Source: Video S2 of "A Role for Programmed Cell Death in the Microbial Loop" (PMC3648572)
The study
The authors study two microbes that live together in very salty water such as the Great Salt Lake: the single-celled, wall-less green alga Dunaliella salina and the archaeon Halobacterium salinarum. They grow them alone and together, under light/dark cycles, and ask how carbon passes between them and how each affects the other.

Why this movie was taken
It tests the direct effect of the archaeon on the alga. D. salina cells are trapped in microfluidic imaging chambers 10 µm deep. Phase contrast timelapse, greyscale, no fluorescent marker. The top part of the image receives an injection of H. salinarum strain NRC-1; the bottom part receives only sterile growth medium (control). Each part appears as a left and a right field; the caption does not explain this division. A clock is printed between top and bottom, from 0 to 46 min; H. salinarum is injected at 10 min, and a label "Halo Injection" appears beside the clock. No scale bar is visible in the frames supplied, and the light conditions during filming are not stated.

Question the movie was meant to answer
Does adding H. salinarum change the appearance or state of D. salina cells compared with sterile medium, and if so, when and in how many cells?

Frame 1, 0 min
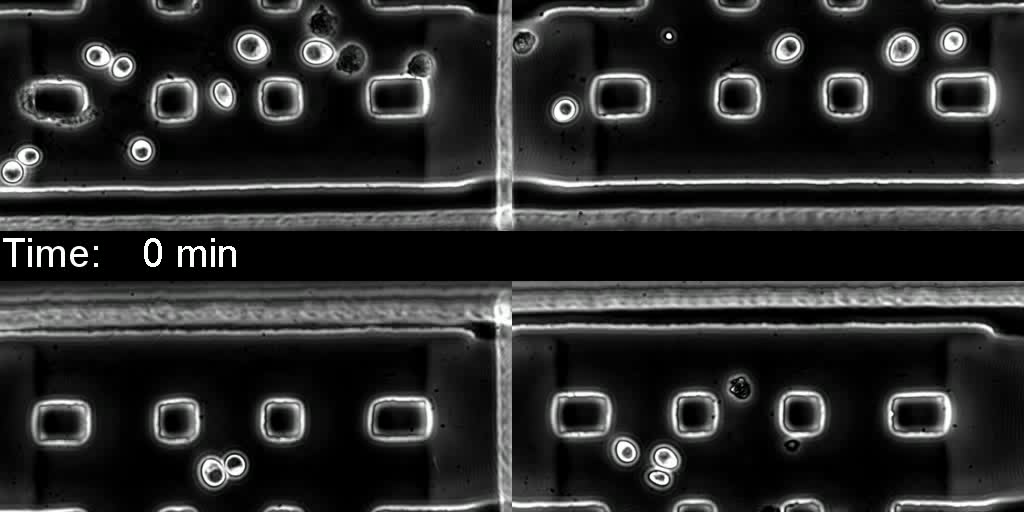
Dunaliella salina lives in near-saturating brine without a rigid wall, so only its plasma membrane and a thin surface coat separate it from the medium. It balances the external salt by filling its cytoplasm with photosynthetically made glycerol, and a cup-shaped chloroplast takes up much of the cell. Halobacterium salinarum instead accumulates salt, mainly KCl, and lives largely on organic compounds, so algal glycerol and other cell contents are potential food. The experiment asks whether the archaeon's arrival changes the alga directly, within minutes, compared with sterile medium.

Before any injection, most algae look intact. About twelve cells in the fields to be treated and five in the controls are smooth, round to oval and strongly phase-bright, as expected if a sealed membrane holds a dense, solute-rich cytoplasm. The darker region inside many is probably chloroplast or other organelles. Some cells touch in pairs, which could be recent division or chance contact.

A few dark, granular bodies, four or so in the treated fields and at least one in the controls, are probably algae that have already died and lost their contents. They cannot be due to the injection, so they set the baseline: the test is whether bright cells now turn dark. The small, uneven control sample limits the comparison, and one frame cannot show swimming.

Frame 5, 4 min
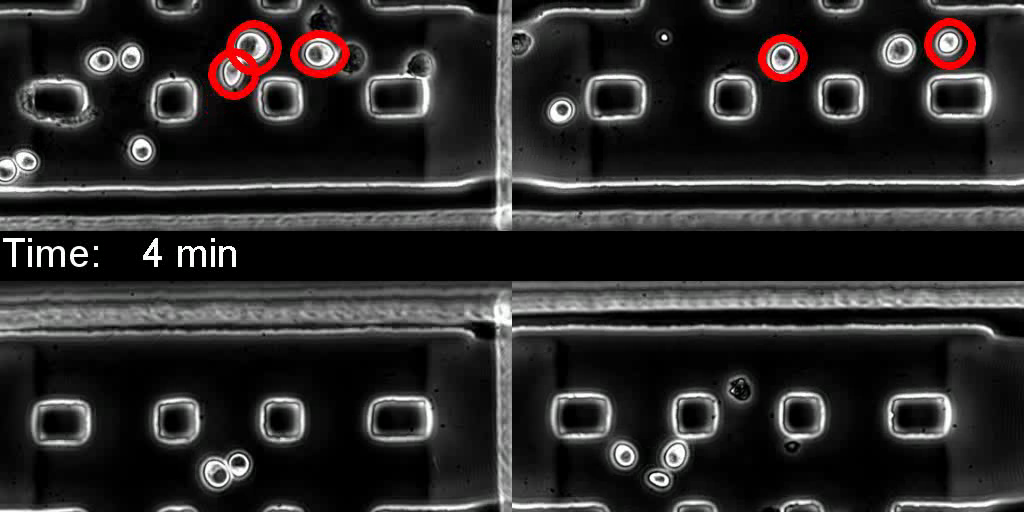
The algae remain intact and change position only slowly, which is the expected baseline six minutes before any archaea are added. All twelve bright cells in the fields to be treated and all five controls keep their smooth outline and phase-bright interior, so their membranes probably still hold in the dense cytoplasm. The already dark bodies are unchanged.

One oval alga leaves the gap between two pillars and comes to rest against a larger neighbour, mostly between 2 and 4 min. In the controls, two touching cells part, so their contact was loose, though they could still be sisters that had finished dividing. About one cell length in minutes is far slower than free *Dunaliella* swimming. Confinement in a chamber perhaps barely deeper than the cells, with weak flagellar beating or residual flow, could explain it.

The authors ring five algae in the treated fields, probably as cells to follow. They do not yet look different from unringed ones.

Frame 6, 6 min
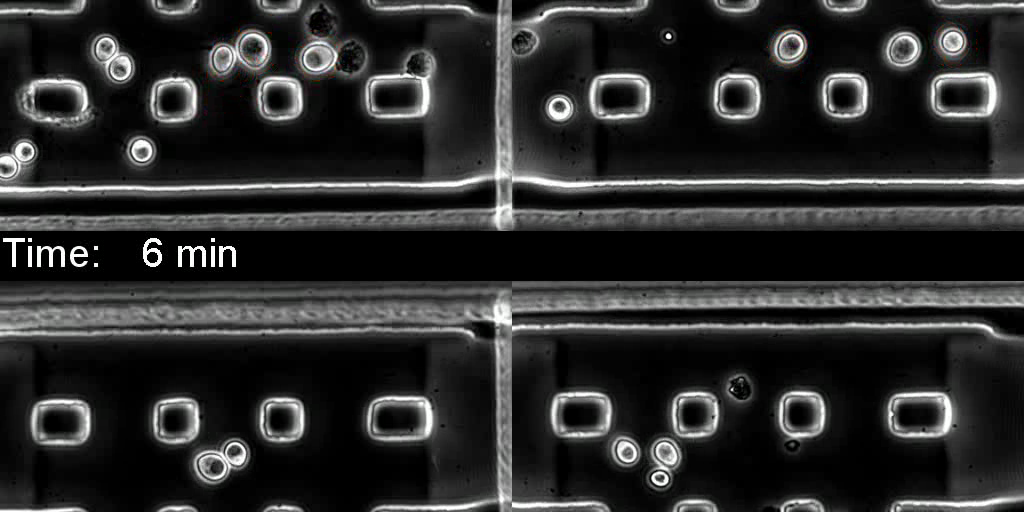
The algae still hold their contents four minutes before the stated injection, but they have begun to spread. All twelve bright cells in the fields to be treated and all five controls stay smooth-edged and phase-bright, and no new dark body appears. Since the start, however, the cells whose outlines can be followed have grown by about 5–17% in area in both treatments, mostly after 4 min, while the pillars keep their size. Turning alone would not do this, because most become broader across their narrow axis too. Water uptake by these wall-less cells is one explanation. Slight flattening in the shallow chamber, perhaps with a small focus change, is another, since the old dead bodies also look somewhat wider. Archaea cannot be the cause, because the controls do the same.

The cells also keep shifting, by less than a body length in two minutes. In one treated field two separate algae swing round and come into contact, and the small oval cell slides from below its larger neighbour to beside it. In the controls, two neighbours close the gap between them. Such easily made contacts favour chance meeting over recent division for at least some pairs. Both treatments move alike, so weak flagellar beating or slight residual flow could explain it.

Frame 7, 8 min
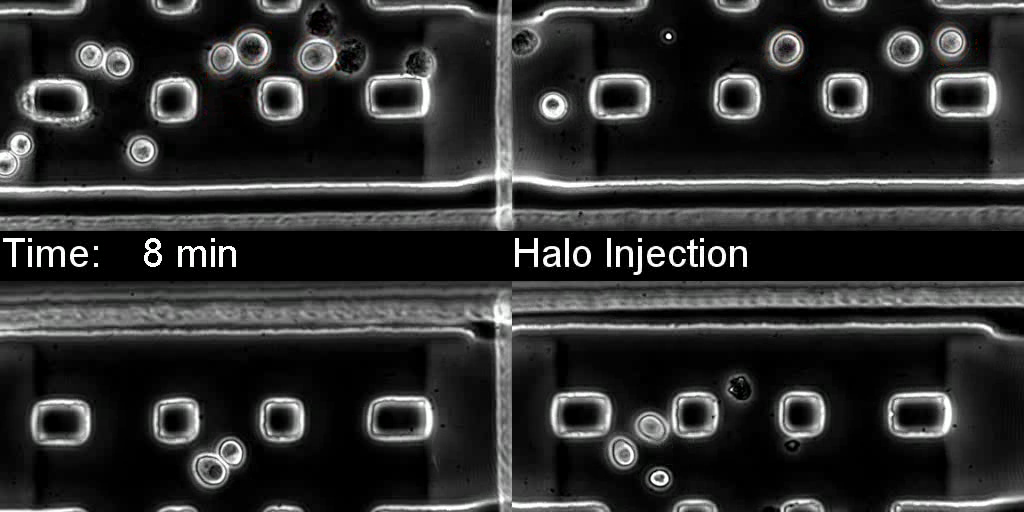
The algae remain sealed but keep spreading as the injection begins. The label now reads "Halo Injection" with the clock at 8 min, although the stated time is 10 min, so this frame is the last before exposure or falls at its very start. All twelve bright cells in the treated fields and all five controls keep a smooth, closed outline, and no recognisable archaea have appeared among them.

Outlines have now grown by 29–32% in area in three measurable ringed cells, by 21–23% in two unringed treated cells and by 6–22% in the controls. Most cells also look greyer and more even inside, as expected if the cytoplasm takes up water or the cell is pressed thinner. Because the growth started before the label and includes the controls, a change of medium, a pressure change in the chambers or a focus shift fits better than the archaea. The ringed cells may be stretched most, but they are few.

The largest move is in the sterile controls, where one alga leaves its small neighbour and shifts about a body length into the gap between two pillars. The two cells beside it barely move. Uniform flow should have carried all three, so this favours flagellar propulsion for that cell, though the beating itself is not resolved.

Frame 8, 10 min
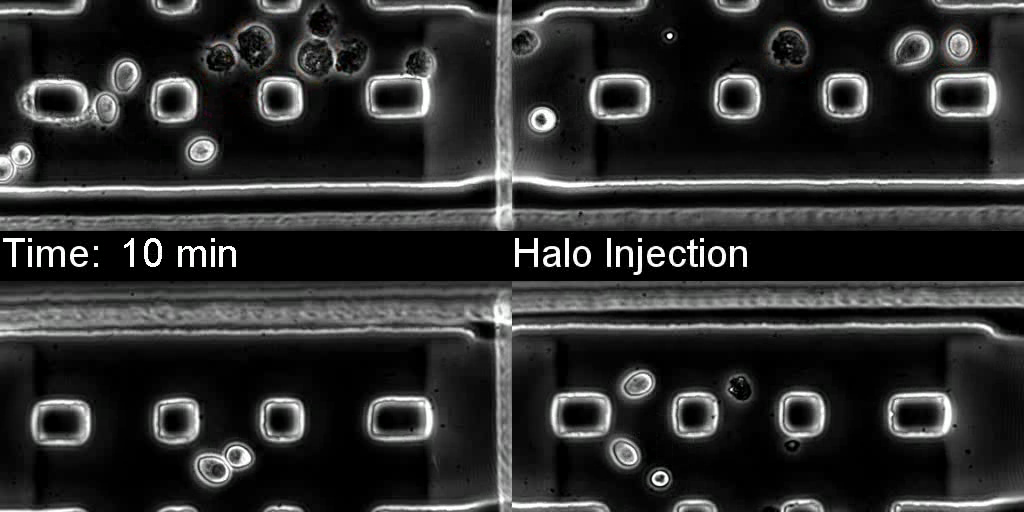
Four of the twelve intact algae in the treated fields have abruptly died, turning between the 8 and 10 min frames from smooth, phase-bright cells into dark, granular bodies like those present at the start. The label was already showing at 8 min but the stated injection time is 10 min, so death comes within about two minutes of injection at most. All five controls stay bright. The dead cells keep their place and are about as wide as the spread-out living cells or slightly wider, so their membranes probably failed and lost glycerol and other solutes, leaving an organelle-rich ghost. The escaping solutes are invisible. In another recording from this study, a single dying *D. salina* spreads suddenly from one frame to the next while its chlorophyll stays with the remains, and no archaea are mentioned there, so such a collapse is not specific to them.

This speed argues against archaeal growth or starvation and favours a lytic factor already in the injected culture, or a salt mismatch or mechanical stress. The cells were enlarging beforehand in both treatments, so an added insult may have tipped already strained membranes. No archaea are resolved, and four of twelve against none of five is suggestive only.

The eight survivors remain sealed, so sensitivity or exposure differs between cells. Several have moved or become oval, but controls have too, so this is not a specific response. The dead cells appear to be among those ringed, so the rings were probably chosen with hindsight.

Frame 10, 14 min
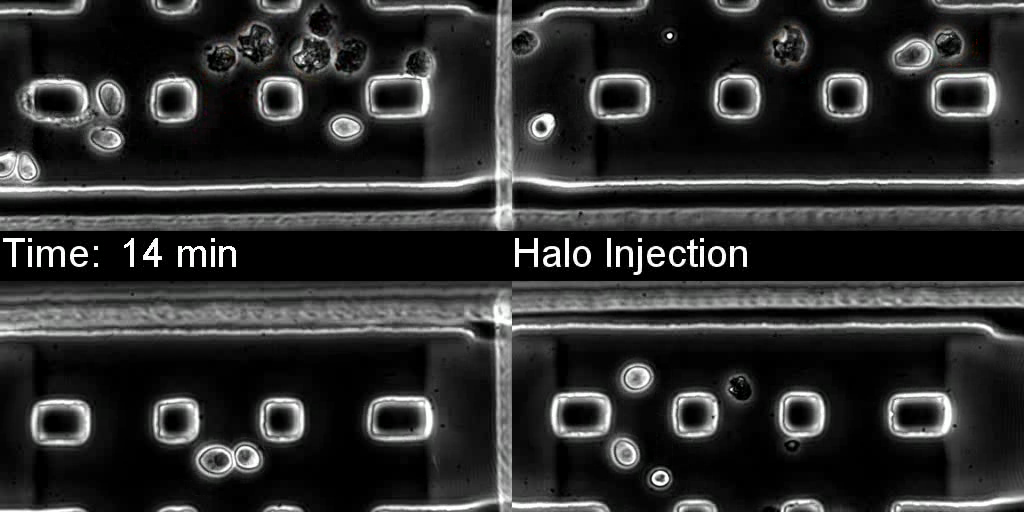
The killing continues but slows: between 10 and 12 min a fifth alga, the small oval cell beside the pointed one, becomes a dark, granular body, and nothing further dies by 14 min. That makes five of twelve against none of five controls, still a small sample. The number matches the five ringed cells, supporting hindsight selection. The dying cell's pointed neighbour stays bright although the two are now almost touching, so death does not simply spread by contact or by exposure at one spot. Cells probably differ in sensitivity.

Three larger dead bodies change further, developing irregular bright patches and uneven outlines while most smaller ghosts look stable. Their remaining contents are probably rearranging or breaking down after the membrane failed; archaea feeding on them is possible, but none are resolved.

One survivor travels several body lengths between 10 and 12 min, then turns. Its neighbours move far less, which favours swimming over uniform flow and suggests working flagella.

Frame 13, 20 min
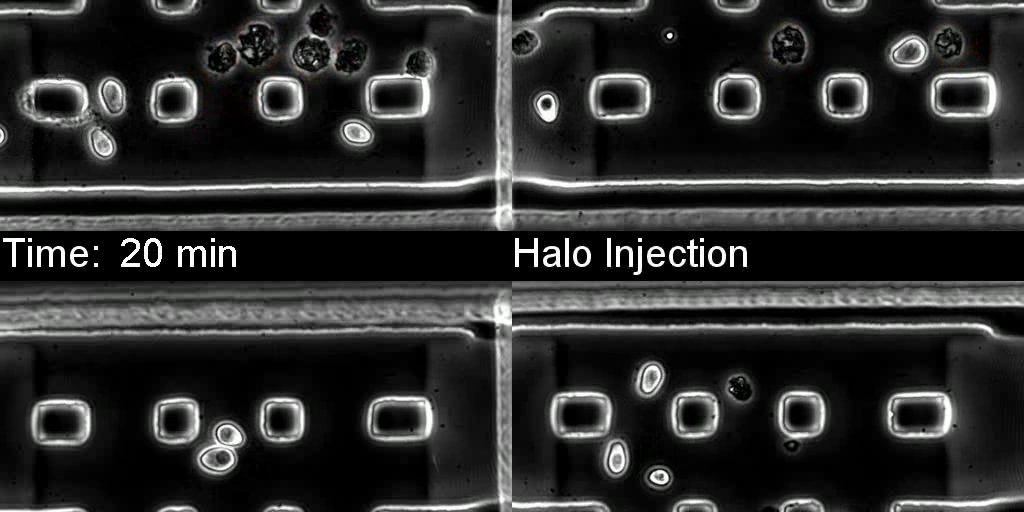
The killing has stopped for now: no alga has died since 12 min, so the five deaths form one brief burst just after the injection. If a lytic factor is still present, the survivors probably resist it. It may instead have been diluted or used up, or the lethal stress may have come only with the injection itself. Steadily growing archaeal attack fits less well.

The five survivors still fully in view and all five controls stay smooth and phase-bright. The survivor beside the fifth ghost, drawn out to a blunt point at 12–14 min, becomes more compact and brighter again, so whatever distorted it was not lethal. A touching pair drifts to the field edge, leaving at most a sliver of one cell, so their fate is becoming unknown.

The ghosts settle in different ways. Two of the larger ones lose the notches in their outline by 18–20 min; in one of these the bright patches shrink sharply, while another large ghost gains patches. The small fifth ghost, round at 12 min, turns ragged. Leftover organelles and membrane are probably still rearranging, which needs no archaeal feeding.

Living cells in both treatments keep turning and shifting while the ghosts stay put. This fits flagellar activity, although ghosts may simply stick to the chamber. In the controls, one alga swings around its partner without parting, so that pair may adhere.

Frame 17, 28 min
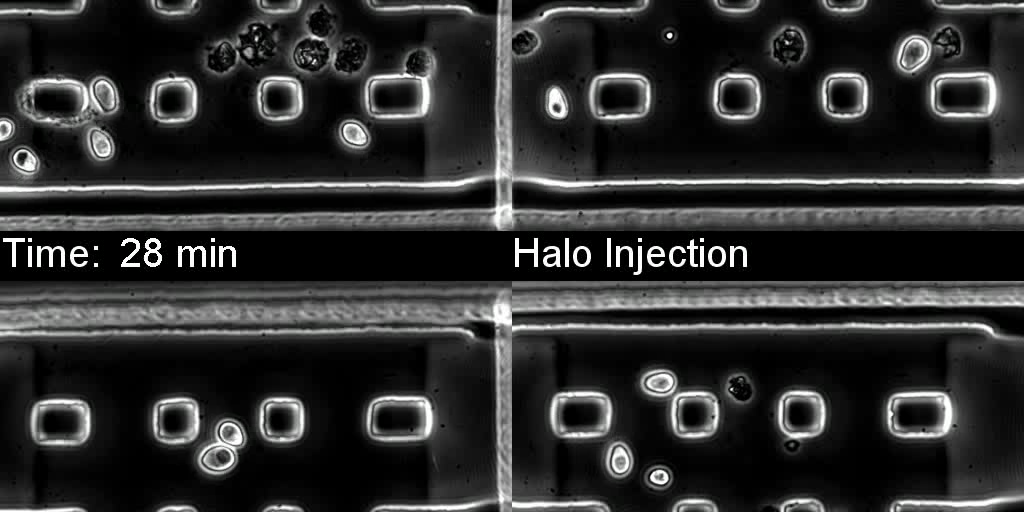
The surviving algae keep their membranes sealed, and the pause in killing now extends to 16 minutes. All five survivors followed at 20 min and all five controls stay smooth and phase-bright. By 24–26 min two bright cells come in from the field edge, probably the pair that drifted out earlier. If so, all seven survivors are intact and the toll stays at five of twelve against none of five. This strengthens the case for resistant survivors or a brief lethal exposure over steadily spreading attack.

The survivors also turn and shift. One settles against a pillar and another swings round to lie beside a ghost without darkening, so nearness to a dead cell is not enough to kill within minutes. Controls move similarly, and their pair still holds together.

The larger ghosts keep their shape, and their bright patches change only gradually. The small fifth ghost has collapsed into a ragged, roughly triangular remnant by about 26 min. Its membrane and cytoskeleton probably lost their hold on the contents, or movement of its living neighbour pulled at it; archaeal feeding remains unshown.

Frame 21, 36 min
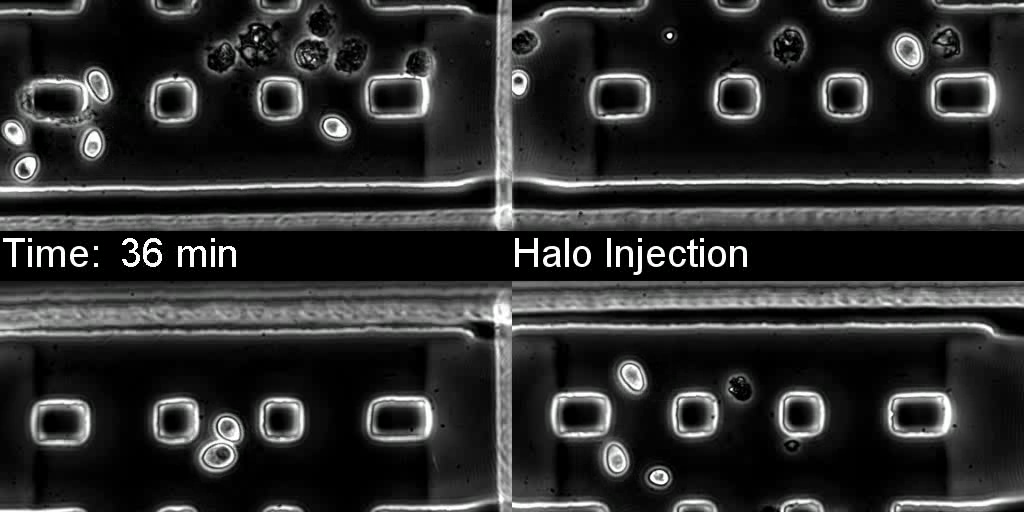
The seven surviving algae remain sealed and phase-bright, so no further killing is seen 24 minutes after the last death. The toll stays at five of twelve, against none of five controls. The longer the pause, the better it fits a short lethal exposure or a resistant remainder, but the movie cannot separate these.

The survivors still change position. Two bright cells slip out of the treated fields by about 30–32 min, and bright cells reappear at the same edges by 36 min, presumably the same ones. Their similar outward and return timing could reflect a slight shift in flow, although other survivors do not follow the full course, so swimming is also possible. In the controls, one alga turns away from a pillar and moves about a body length, mostly between 30 and 32 min, while its neighbours barely move, which favours flagellar motion.

The control pair stays in contact. The ghosts stay put and keep their patches, showing no progressive breakdown that would point to archaeal feeding.

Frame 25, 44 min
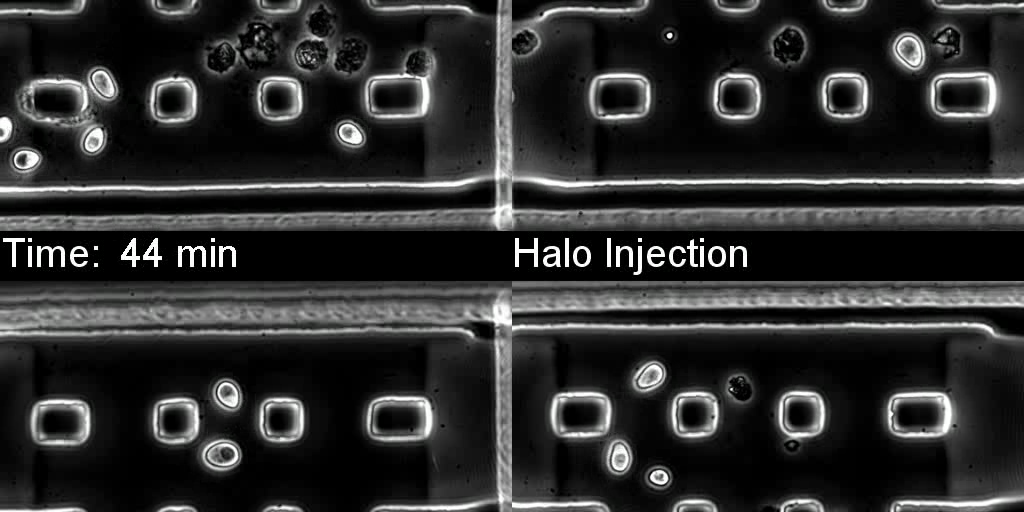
The surviving algae still hold their contents 32 minutes after the last death, so the toll stays at five of twelve against none of five controls. Six of the seven survivors remain at least partly in view and phase-bright; the seventh slips out at the field edge by about 42 min, still bright when last seen, so its fate is open again. A lethal dose confined to the injection or a resistant remainder both still fit.

The survivors probably keep working flagella. One treated alga leaves its pillar, turns by 40 min and is back against it by 42 min, while its neighbours barely move, which is hard to explain by uniform flow. Another looks round at 40 min and oval again at 42 min, favouring turning over swelling.

In the controls, the touching pair parts between 40 and 42 min, so my suggestion of adhesion must be weakened to loose, reversible contact. The ghosts stay where they are. In two of the larger ones the sharp bright patches slowly fade or blur together, so their contents are still loosening or shifting, but they do not disappear and nothing links this to archaeal feeding.

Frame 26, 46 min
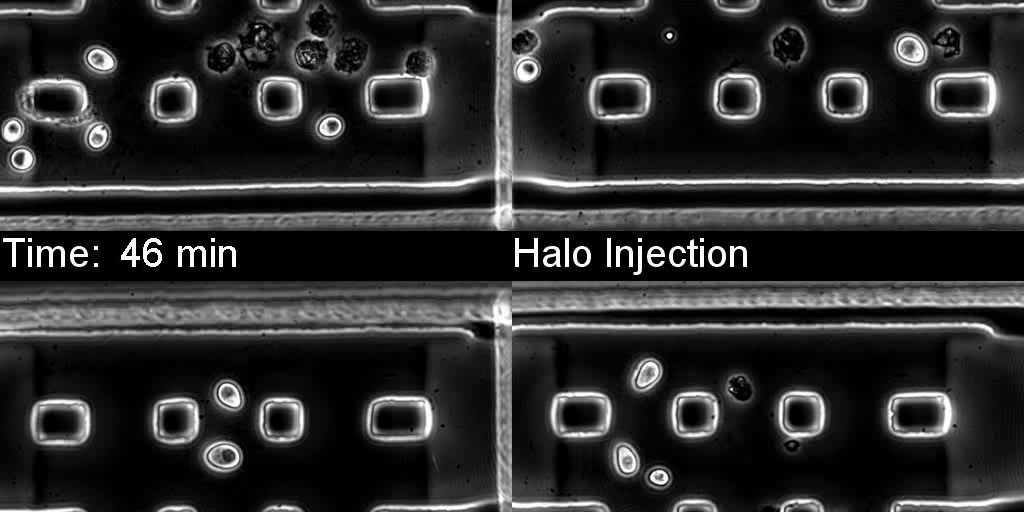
The surviving algae remain sealed to the end of the movie, 34 minutes after the last death. A bright cell reappears at a treated field's edge beside a ghost, probably the seventh survivor, so all seven seem intact. The final toll is five of twelve against none of five controls, all between 8 and 12 min. A gap this size could arise by chance about one time in eight, even treating cells as independent.

The survivors still move. Two treated algae each shift about a body length in different directions while their neighbours barely move, which favours flagellar motion over uniform flow. One looks rounder, probably from turning, because it stays bright.

The ghosts stay put, with no visible sign of being consumed. The brief burst fits a lytic factor in the injected culture acting on sensitive cells, but the movie cannot separate the archaea from their spent medium, a salt mismatch or uneven injection stress. The cells of both treatments enlarged just before the burst, so a shared osmotic or mechanical strain may have made some treated cells easier to break; it was not enough on its own to kill any control. Testing cell-free culture fluid would help.

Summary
*Dunaliella salina* has no rigid wall, so in brine it depends on an intact plasma membrane around glycerol-rich cytoplasm; if the membrane fails, the alga loses its contents. From 0 to 8 min, twelve treated algae and five controls stayed smooth and phase-bright, shifting and turning slowly. About four dark bodies in the treated fields and one in the controls were already dead. Between about 4 and 8 min the measurable living cells of both treatments spread, by 21–32% in outline area in treated and 6–22% in control cells, and most turned greyer inside. Water uptake or flattening in the shallow chamber could do this; the archaea could not, because controls did it too.

Between 8 and 10 min, around the injection, four treated algae became dark, granular ghosts about as wide as the spread-out cells or slightly wider; a fifth followed by 12 min. This probably reflects sudden membrane failure, although leakage itself is invisible.

Killing then stopped. The seven survivors, one or more intermittently out of view, appear intact at 46 min, as do all five controls. Individual cells moved while neighbours barely did, which favours working flagella. Ghosts changed texture and the smallest collapsed into a ragged remnant, but none was visibly consumed. One brief burst fits a transient lethal exposure or a resistant remainder better than steadily spreading archaeal attack.

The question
The movie answers partly. After the injection label appears, five of twelve treated algae change from bright to dark and granular, against none of five controls. The 8 and 10 min frames show the first four deaths, 14 min shows all five, and 36 and 46 min show no more. Timing links death to the injection, but the stated 10 min and the label at 8 min disagree, so the delay is uncertain.

The sample is small: such a gap arises by chance about one time in eight. No archaea are resolved, so they cannot be separated from their spent medium, salt mismatch or injection stress.

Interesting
1. All five deaths were among the eight algae lying in the lane between pillar rows at 8 min; none of the four outside it died. Exposure may have been uneven, yet three of these cells survived, one beside a dying neighbour. Confidence is low, since I noticed this afterwards. Inject dye with the culture and map deaths against dose.

2. The seven survivors may be resistant, through cell-cycle stage, surface coat or glycerol content, or simply have received less. That they survived is fairly certain; the reason is not. Give a second, uniform dose and track the same cells with a membrane-integrity dye.

3. Living cells enlarged in both treatments before the deaths, and three measurable cells that later died had grown most (29–32%, against 21–23% in two treated survivors). That outlines grew is fairly certain, since the pillars did not; the cause is not. Old dead bodies also looked wider, so chamber flattening or a focus change competes with osmotic swelling. Several cells then became oval at 10–12 min, and some outlines shrank part of the way back. Strain may have primed cells to burst. Measure cell volume by three-dimensional imaging, with salt and chamber pressure matched.

